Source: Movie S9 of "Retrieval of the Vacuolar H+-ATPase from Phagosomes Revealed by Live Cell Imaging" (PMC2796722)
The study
The authors feed yeast to living Dictyostelium discoideum amoebae and use confocal microscopy to follow where the V-ATPase, which acidifies endosomes and phagosomes, is located as phagosomes pass through the cell.

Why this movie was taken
It follows a cell with a yeast-containing phagosome late in the phagocytic pathway. Cells were mixed with living, unlabelled budding yeast (S. cerevisiae) about 6 h earlier and lie under a thin agarose layer; in such experiments it was slightly dried so that it pressed on the cells. Green: VatM-GFP, a transmembrane V-ATPase subunit, marking membranes that carry the pump, including phagosome membranes. Red: mRFP-α-tubulin, reporting microtubules, according to the movie caption (the matching figure legend lists different markers, apparently in error). Single view, spinning-disc type confocal. Frames were taken every 0.5 or 1 s; which applies here is not stated. No clock or scale bar is printed.

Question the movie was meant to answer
What happens over time to the yeast-containing phagosome and to the V-ATPase in its membrane, and where are microtubules meanwhile?

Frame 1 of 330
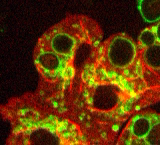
These Dictyostelium amoebae are professional phagocytes, digesting living yeast in membrane-bound phagosomes. A new phagosome normally gains V-ATPase within minutes. The pump uses ATP to drive protons into the lumen, and the acid activates hydrolases. In other work on Dictyostelium, the pump is later retrieved in small vesicles, the lumen becomes neutral again, and the residue is expelled by exocytosis. Microtubules radiate from a centrosome beside the nucleus and serve as tracks for endosomes. The movie asks what happens to a late phagosome and its pumps, and whether microtubules lie where membrane is being remodelled.

At this moment, about 6 h after feeding, the central cell holds phagosomes that still carry the pump: VatM forms a continuous rim around two neighbours in its upper lobe and around a larger one nearby. The two neighbours are closely apposed but appear to have separate lumens. Dense clusters of VatM-positive vesicles, probably endosomes and perhaps contractile vacuole membrane, crowd beside them and deeper in the cell. Tubulin fills the cytoplasm and forms strands running alongside these membranes. Two tubulin-excluding bodies lack a clear VatM rim; they could be nuclei or phagosomes that have lost the pump. One frame cannot show whether pumps are arriving or leaving, and VatM reports pump location, not pH.

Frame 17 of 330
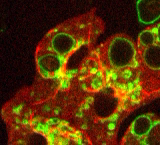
Over these 16 intervals, 8 or 16 s depending on the frame rate, the cell keeps the pump on its phagosomes while reorganising the cytoplasm around them. VatM still rims the two neighbours and the larger phagosome without a clear gap or fading, so no wholesale retrieval is under way yet.

The VatM-positive vesicles regroup within a few frames, and microtubules bend and loop around one cluster. Motors, probably dynein and kinesins, could be hauling vesicles and in turn buckling the microtubules, though cytoplasmic flow could contribute.

The two rimless bodies now look more like nuclei than pump-depleted phagosomes. A persistent tubulin focus, probably a centrosome, sits against the larger body, and strands radiate from it; a similar focus lies beside the elongated one, sending strands into the cell base. The larger body briefly draws out into a point and the other narrows, as soft nuclei would under cytoskeletal pulling or crowding. Meanwhile the upper lobe pushes out a pointed tip, so the cell remains motile.

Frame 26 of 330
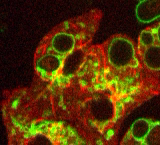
The cell still keeps its pumps on the phagosomes while VatM-positive membranes are pulled and reshaped along its microtubules. Both neighbours and the larger phagosome keep continuous VatM rims, so these few seconds show no bulk retrieval. A small VatM-lined pocket on the side of the larger phagosome becomes clearer and persists. It could be a bud leaving, a vesicle docking or fusing, or just an endosome pressed against it; nothing is seen to detach.

Below the two neighbours, a VatM-positive compartment draws out into a thin tubule with a rounded end, roughly parallel to straight microtubules that run from the focus beside the elongated nucleus. Its extension away from that focus suggests plus-end pulling, probably by kinesin, although tubulin shows only the tracks. Around the larger nucleus, the vesicle group on one side disperses as VatM-positive membranes and microtubules curve beneath it. Both nuclei change shape without gaining VatM, supporting their identification as nuclei.

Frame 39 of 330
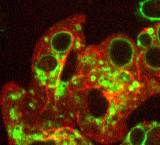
The central cell still keeps its pumps on the phagosomes, but one pump-bearing membrane at a phagosome's edge has gone. The larger phagosome's VatM-lined pocket persists for most of this interval, then shrinks and vanishes near its end, leaving a smooth, closed rim. It may have detached, merged back or left the focal plane. Bright vesicles nearby were there before it vanished, so they need not derive from it.

A neighbouring phagosome, partly out of view, now shows small VatM-positive beads along its outer face. Its rim was smooth earlier, so these may be the first buds of pump retrieval, though docked vesicles would look similar.

Elsewhere the traffic is mostly vesicle sorting. VatM-positive membranes pack into a compact cluster at the elongated nucleus's tip, beside a thick microtubule bundle, while that nucleus narrows further. Microtubules from the other focus arch over the larger nucleus and loop around vesicles, consistent with motor-driven forces. The earlier thin tubule was short-lived; only short rods and small vesicles remain there.

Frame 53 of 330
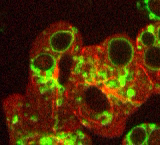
The central cell still shows no pump retrieval: VatM remains continuous around both neighbours and the larger phagosome, and the pocket has not returned. Pump-bearing endosomes are being sorted along microtubules instead. The compact cluster at the elongated nucleus's tip loosens, and by the end a few ring-shaped vesicles are strung along the straight microtubules toward the cell base. A bright VatM compartment beside the larger nucleus also moves steadily outward, away from the centrosome. Both movements fit plus-end transport, probably by kinesin, though flow could contribute.

The microtubule loop above the larger nucleus disappears as a thick bundle forms across its surface; the nucleus slants along it, as if pressed by the array. The upper lobe's pointed tip retracts and rounds up.

Beading is more pronounced on the neighbouring, partly visible phagosome, where a small ring-like vesicle now sits beside the outer face. This strengthens the case for budding, but no fission is resolved and docking remains possible.

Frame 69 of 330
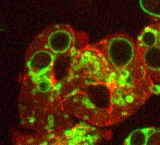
The central cell still retains VatM around both neighbours and the larger phagosome, so bulk retrieval has not begun. The partly visible phagosome in the adjacent cell loses its beads yet keeps a strong, smooth rim, so they now look more like transiently associated vesicles than the start of retrieval.

Beside the elongated nucleus, a VatM-positive tubule stretches along microtubules toward the cell base, then gives way to a compact patch at the nucleus and separate membranes farther out. Motor pulling followed by fission would explain this, though the break is not resolved. Below the lower neighbour, a ring with a dark lumen emerges from the VatM cluster: perhaps a filling contractile vacuole bladder, or an endosome coming into focus.

Around the larger nucleus, curved microtubules give way to straighter bundles meeting at the centrosome, and the nucleus becomes angular, as if pressed by them. Small tubulin-containing, VatM-poor protrusions at the cell edge are probably blebs, which are common in compressed amoebae.

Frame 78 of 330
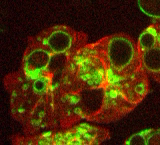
Pump-bearing endosomes now gather at the centrosome beside the larger nucleus, reversing the earlier outward drift. The round, bright VatM compartment, stationary at first, moves rapidly inward and stops near the tubulin focus. The band of VatM membranes above the nucleus condenses into ring-shaped vesicles beside the same focus. This convergence fits minus-end transport, probably by dynein, though the centrosome and nucleus also shift together, consistent with a physical linkage. A VatM ring near the cell margin also travels inward, but the margin retracts with it, so flow may carry it.

VatM rims on the two neighbours and the larger phagosome remain continuous. Below the lower neighbour, vesicles compact into a patch against its rim; docking and budding remain indistinguishable. The dark-lumened ring sharpens but neither empties nor collapses, so it has not behaved like a discharging contractile vacuole.

One caution: separate nuclei and centrosomes, with notches between the lobes, mean the "central cell" may be two abutting amoebae. The outer bleb enlarges.

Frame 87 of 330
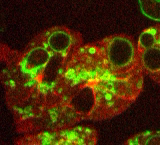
The cells now redistribute pump-bearing endosomes around both centrosomes, while VatM still forms closed rims around the two neighbours and the larger phagosome. A bright, round VatM compartment next to the larger phagosome moves within about two frames to the cell margin, then parks there. Its path follows arched microtubules away from the centrosome, which fits kinesin transport; nothing shows that it budded from the phagosome.

The ring-shaped vesicles above the larger nucleus spread into an arc with a trailing arm, then draw into a band along the centrosome as that focus elongates. Dynein pulling probably contributes, but nucleus and centrosome shift together.

The dark-lumened ring vanishes abruptly, leaving small VatM membranes. Contractile vacuole discharge, which I doubted earlier, is therefore possible again, although loss of focus would look similar. VatM membranes then spread into a thick crescent along the lower neighbour's rim, close to the other centrosome. They could be docking or budding; no fission is visible. The outer bleb gives way to a broader protrusion.

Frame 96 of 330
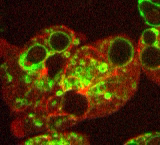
Endosomes near the larger nucleus now spread out from their centrosome, even as single pump-bearing vesicles move toward it. The dense VatM band opens into a fan of separate rings among diverging microtubules. Meanwhile, a small ring travels up beside the nucleus next to a curved microtubule, as dynein cargo would. The bright compartment that had parked at the margin, probably the same one, moves back inward beside the larger phagosome, so that stop was only temporary.

The nucleus first stretches to a point, then flattens against a straight microtubule bundle and finally rounds up, its centrosome shifting with it. This again fits a nucleus mechanically linked to, and deformed by, the array.

VatM rims on the larger phagosome and both neighbours remain closed. The lower neighbour's crescent persists beside its centrosome, making a stable association more likely than a passing cluster, but docking and budding remain unresolved. In the adjacent cell, the partly visible phagosome becomes angular and gains thick VatM patches on its rim; clustering, budding or overlapping membrane could explain this.

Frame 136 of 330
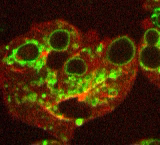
The larger phagosome divides while its membrane still carries the pump. It first draws out toward the cell interior, then puts out a small VatM-lined lobe joined by an open neck. Over about eight frames (4 or 8 s) the lobe swells in section while the neck narrows to a thin VatM tether. By the next frame the tether is gone, and a closed vacuole with about half the parent's section moves off to the elongated nucleus, leaving a rounded parent. This is very probably fission. The two rims are about equally bright, so the pump is partitioned rather than retrieved.

Curved microtubules lie near the lobe as it moves deeper into the cell, so motors could be pulling it; what cuts the neck is unknown. The parent does not shrink in section, so material may have come from outside the focal plane. A yeast bud could give the dumbbell shape, but bud growth is far too slow to explain its enlargement. The unlabelled contents stay unknown.

The lower neighbour's crescent spreads into a beaded VatM coat around most of its rim, and the adjacent cell's angular phagosome also becomes beaded. Both could be the start of vesicular retrieval, but docking would look similar.

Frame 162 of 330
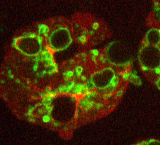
The larger phagosome's parent probably fuses with the plasma membrane before its pump is retrieved. About six frames in, a tubulin-filled bleb erupts from the cell edge beside it, outlined by VatM, although earlier blebs carried none. The parent's rim then fades, losing about a third of its VatM signal in 16 frames, while the rims of its daughter and of a phagosome in the neighbouring lobe hold steady, so bleaching does not explain it. Pump spreading from the phagosome into the plasma membrane, through a pore outside the focal plane, would explain both changes. About 15 frames after the bleb, a gap opens in the rim facing the medium and widens, while the bleb shrinks into a crumpled VatM fold. No expulsion is seen, and local fusion of VatM vesicles could also mark a bleb. Normally the pump is retrieved before exocytosis (PMC5900056), so this opening would be premature.

The daughter stays by the elongated nucleus, then moves quickly outward beneath the parent, dented on its trailing side and gaining a VatM patch. A vesicle-free zone lies behind it, as an actin tail would leave, though actin is unlabelled. Its independent movement confirms that it is separate.

The lower neighbour sheds its beaded coat, leaving a smoother rim that still carries the pump, while VatM membranes mass beside the nearby centrosome. Whether they budded from it or had only docked is unresolved. The larger nucleus rounds up as a straight microtubule bundle forms along its flank.

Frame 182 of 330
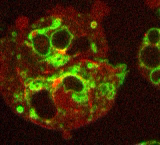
The larger phagosome's parent probably completes exocytosis before its pumps have been retrieved. Its open rim collapses within about three frames, leaving a concave notch in the cell edge with a VatM-positive horn at one side; the notch then flattens beneath an arched microtubule. The horn sinks to the margin beside the crumpled VatM fold left by the bleb, and together they form a spiky patch, as expected if unretrieved pump now lies in the plasma membrane. Compression may have forced premature release, but the unlabelled contents are not seen leaving, so movement out of focus remains possible. VatM membranes also mass inside the nearby margin, but some were there already, so they cannot all be recovered phagosome membrane.

The daughter leaves its VatM patch behind, slides along the margin, bends, then turns inward and reaches the centrosome beside the larger nucleus. For most of this run a vesicle-free zone of cytoplasm follows it, and its dents face that zone. An actin tail pushing from behind would produce both, although dynein could still help on the inward leg. Its deformability suggests a largely fluid lumen. It retains VatM throughout, although thinly on its indented side, so pump retrieval remains unproven.

The two neighbours keep their rims, with VatM membranes gathered around them.

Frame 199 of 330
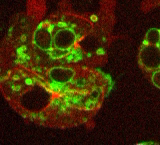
The daughter phagosome makes a round trip while keeping its pumps. It leaves the centrosome and runs to the cell margin, then bends beneath an arched microtubule bundle and returns inward. The vesicle-free zone is again behind it on the early outward leg, lies beside it as it turns, and is behind it once more on the return, with a dent facing it. This fits pushing by an actin tail that swings to the other side, better than a simple switch between kinesin and dynein, but neither actin nor motors are labelled. VatM stays continuous around it throughout, so retrieval is still not evident. A dense VatM cluster now lies between it and the centrosome; whether these vesicles serve the phagosome or simply gather there is unclear.

The centrosome slides around the nucleus as its microtubules straighten, and VatM membranes align along them. The crumpled VatM patch stays outside the microtubule arch and spreads into a crescent along the margin, as expected if exocytosed pump remains in the plasma membrane, though collapsed phagosome membrane is possible.

Around the two neighbours, their overlying cluster thins. A flattened VatM-lined compartment opens abruptly beneath them, perhaps a filling contractile vacuole or a fused endosome. Their rims persist.

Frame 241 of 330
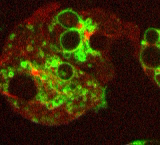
The daughter phagosome still carries its pumps, but VatM membrane now appears inside its outline. A dent with a faint VatM speck comes first; a small ring is then distinct for about the last 20 frames and moves with the phagosome. It could be membrane budded inward, a finger of membrane cut in cross-section, or a vesicle indenting it from above or below. The daughter also rounds up and looks smaller in section, but its rim stays closed. A bright VatM compartment settles beside it and gives way to a vesicle cluster; docking and retrieval remain indistinguishable.

Its centrosome and nucleus move away, and nearby VatM endosomes spread into scattered rings.

The flattened compartment beneath the two neighbours collapses within about five frames, leaving thin VatM sheets, which fits contractile vacuole discharge or loss of focus. The lower neighbour swings up around its partner, becoming the outer of the two, and sheds most VatM patches as membranes mass near two tubulin foci, consistent with dynein-driven gathering.

The VatM margin patch shrinks but stays concentrated at one stretch of the edge, so something may be restricting its spread through the plasma membrane, or it is still-folded phagosome membrane.

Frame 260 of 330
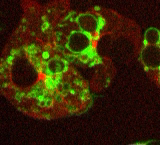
The centrosome beside the larger nucleus slides around it toward the daughter phagosome, and pump-bearing vesicles converge with it. Scattered VatM rings condense into a dense cluster between the centrosome and phagosome, as expected for dynein-driven gathering. The daughter is squeezed into an oval, becomes angular, then gains small VatM beads and patches on its rim. This could be the onset of retrieval, but docking remains possible and no bud is seen leaving. The internal VatM structure persists but changes shape and position, which fits mobile membrane inside the lumen or a changing indentation from above or below.

The inner neighbour, formerly the upper one, also gains a thicker, lumpy rim, chiefly facing the nearby tubulin foci, where vesicles pack tightly. Its lumen stays closed.

The VatM margin patch loses its spikes and thins into a faint crescent as that edge retracts, leaving a fine trailing fibre, so its membrane may be spreading or being recovered. Meanwhile, the opposite side of the cell body protrudes.

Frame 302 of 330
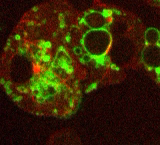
The daughter phagosome deforms severely without losing its pumps. It flattens beside the larger nucleus's centrosome, fills with speckled VatM membrane, then becomes a tapered outline around a dense VatM cluster. This could be a partly collapsed, infolding phagosome or pump-bearing membrane being packaged for retrieval. However, vesicles lying over it, or a glancing section through its surface, would look similar. No expulsion is seen.

The larger nucleus briefly pinches into a dumbbell with the centrosome at its waist, then rounds up within a couple of dozen frames. This is mechanical squeezing, not division, as no spindle forms.

The inner neighbour swells: its lumen nearly doubles in section, while its partner's section stays about the same and its own rim remains closed and sharp. Fluid entry or fusion with other compartments would explain this; a shift in focus alone is less likely because the increase is steady. One tubulin focus beside it stretches into an arc between phagosome and nucleus, so microtubules now hug that rim directly, while the other stays compact and moves along the outer neighbour. VatM membranes largely clear from that side but remain massed at the base, beside two small dark-lumened rings. Both neighbours keep closed rims.

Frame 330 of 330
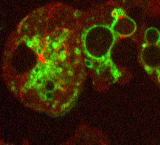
The daughter phagosome loses its identity as a single compartment, and its pump-bearing membrane apparently ends up in small vesicles around the centrosome. Its tapered outline flattens into a narrow, folded loop, then curls into an arc around several VatM rings. About 14 frames in (7 or 14 s), only separate rings and vesicles remain, among curved microtubules and spokes radiating from the centrosome. Fragmentation of a collapsed phagosome, with motors pulling membrane along these tracks, would explain this, and the earlier internal membranes would then be infolding. However, scission is not resolved, and movement out of focus beneath the nearby vesicles remains possible. No pump-free remnant or expulsion is seen, so this is not clear retrieval before exocytosis.

The outer neighbour swings around its partner toward the nucleus, following the tubulin arc, and ends with tubulin against both sides. Its VatM rim thins on the outward side while vesicles gather at its tip, possibly early retrieval. Its partner keeps a full rim and goes on swelling, its lumen section growing by about another third.

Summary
Dictyostelium digests yeast in phagosomes acidified by the V-ATPase. Endosomes, moving along microtubules, carry pump-bearing membrane to and from the cell centre. The film lasts about 165 or 329 s (0.5 or 1 s per frame). The central cell mass is two amoebae, clearly separate by frame 199. The larger phagosome kept a closed VatM rim until, over frames 123–132, a VatM-bearing vacuole pinched from it (separate by 65 or 131 s). At frames 141–142 (about 70 or 141 s) a VatM-outlined bleb erupted beside the parent, whose rim began to fade. A gap opened toward the medium near frame 157, and the rim collapsed by frame 165 (82 or 164 s), leaving a VatM patch at the margin. The vacuole stayed inside, shuttled between margin and centrosome, gained internal VatM membrane and crumpled. By about frame 316 (157 or 315 s), only small VatM vesicles remained around the centrosome. The two phagosomes in the other cell kept their rims; the originally upper one's lumen more than doubled in section from frame 261 to 330.

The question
Partly answered. A vacuole separates, and about ten frames later the parent probably fuses with the plasma membrane while it still carries pump. This is best read as premature exocytosis. Normally the pump is retrieved first (PMC5900056), and a companion recording shows a phagosome losing VatM while its neighbours keep theirs. Here vacuole and parent had similar rim brightness, so the split itself did not clear pump from the parent; unretrieved pump reached the plasma membrane. The deformable vacuole probably holds fluid while the yeast stays with the rigid parent. Frames 302–330 suggest that the vacuole then vesiculates, returning pump to endosomes. Microtubules lie beside the separating lobe, arch along the margin, and radiate through the final vesicles. The fusion pore, yeast expulsion and pH are not shown.

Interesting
The VatM patch at the exocytosis site stays concentrated for at least 78 frames (182–260), then thins into a fine line along the margin that remains at the end. Slow diffusion, a membrane barrier or still-folded phagosome membrane could hold it together. I am confident it persists, but unsure why. Photobleaching the patch, with a plasma membrane dye and clathrin or actin markers, would separate these.

An actin tail probably drives much of the vacuole's shuttling. In frames 160–188 it usually moves away from a vesicle-free zone facing its dented rear, and a companion recording with an actin marker shows actin filling the concave rear of such a vacuole. Motors may contribute; my confidence is moderate because actin is unlabelled here. Imaging actin with VatM, with and without nocodazole or latrunculin, would test this.

The larger nucleus pinches into a dumbbell with the centrosome at its waist, then recovers (260–302). This suggests a soft nucleus squeezed by microtubules or cell contraction. The deformation is clear, its cause is not. Laser-cutting microtubules and inhibiting myosin II, with a nuclear envelope marker, would distinguish them.

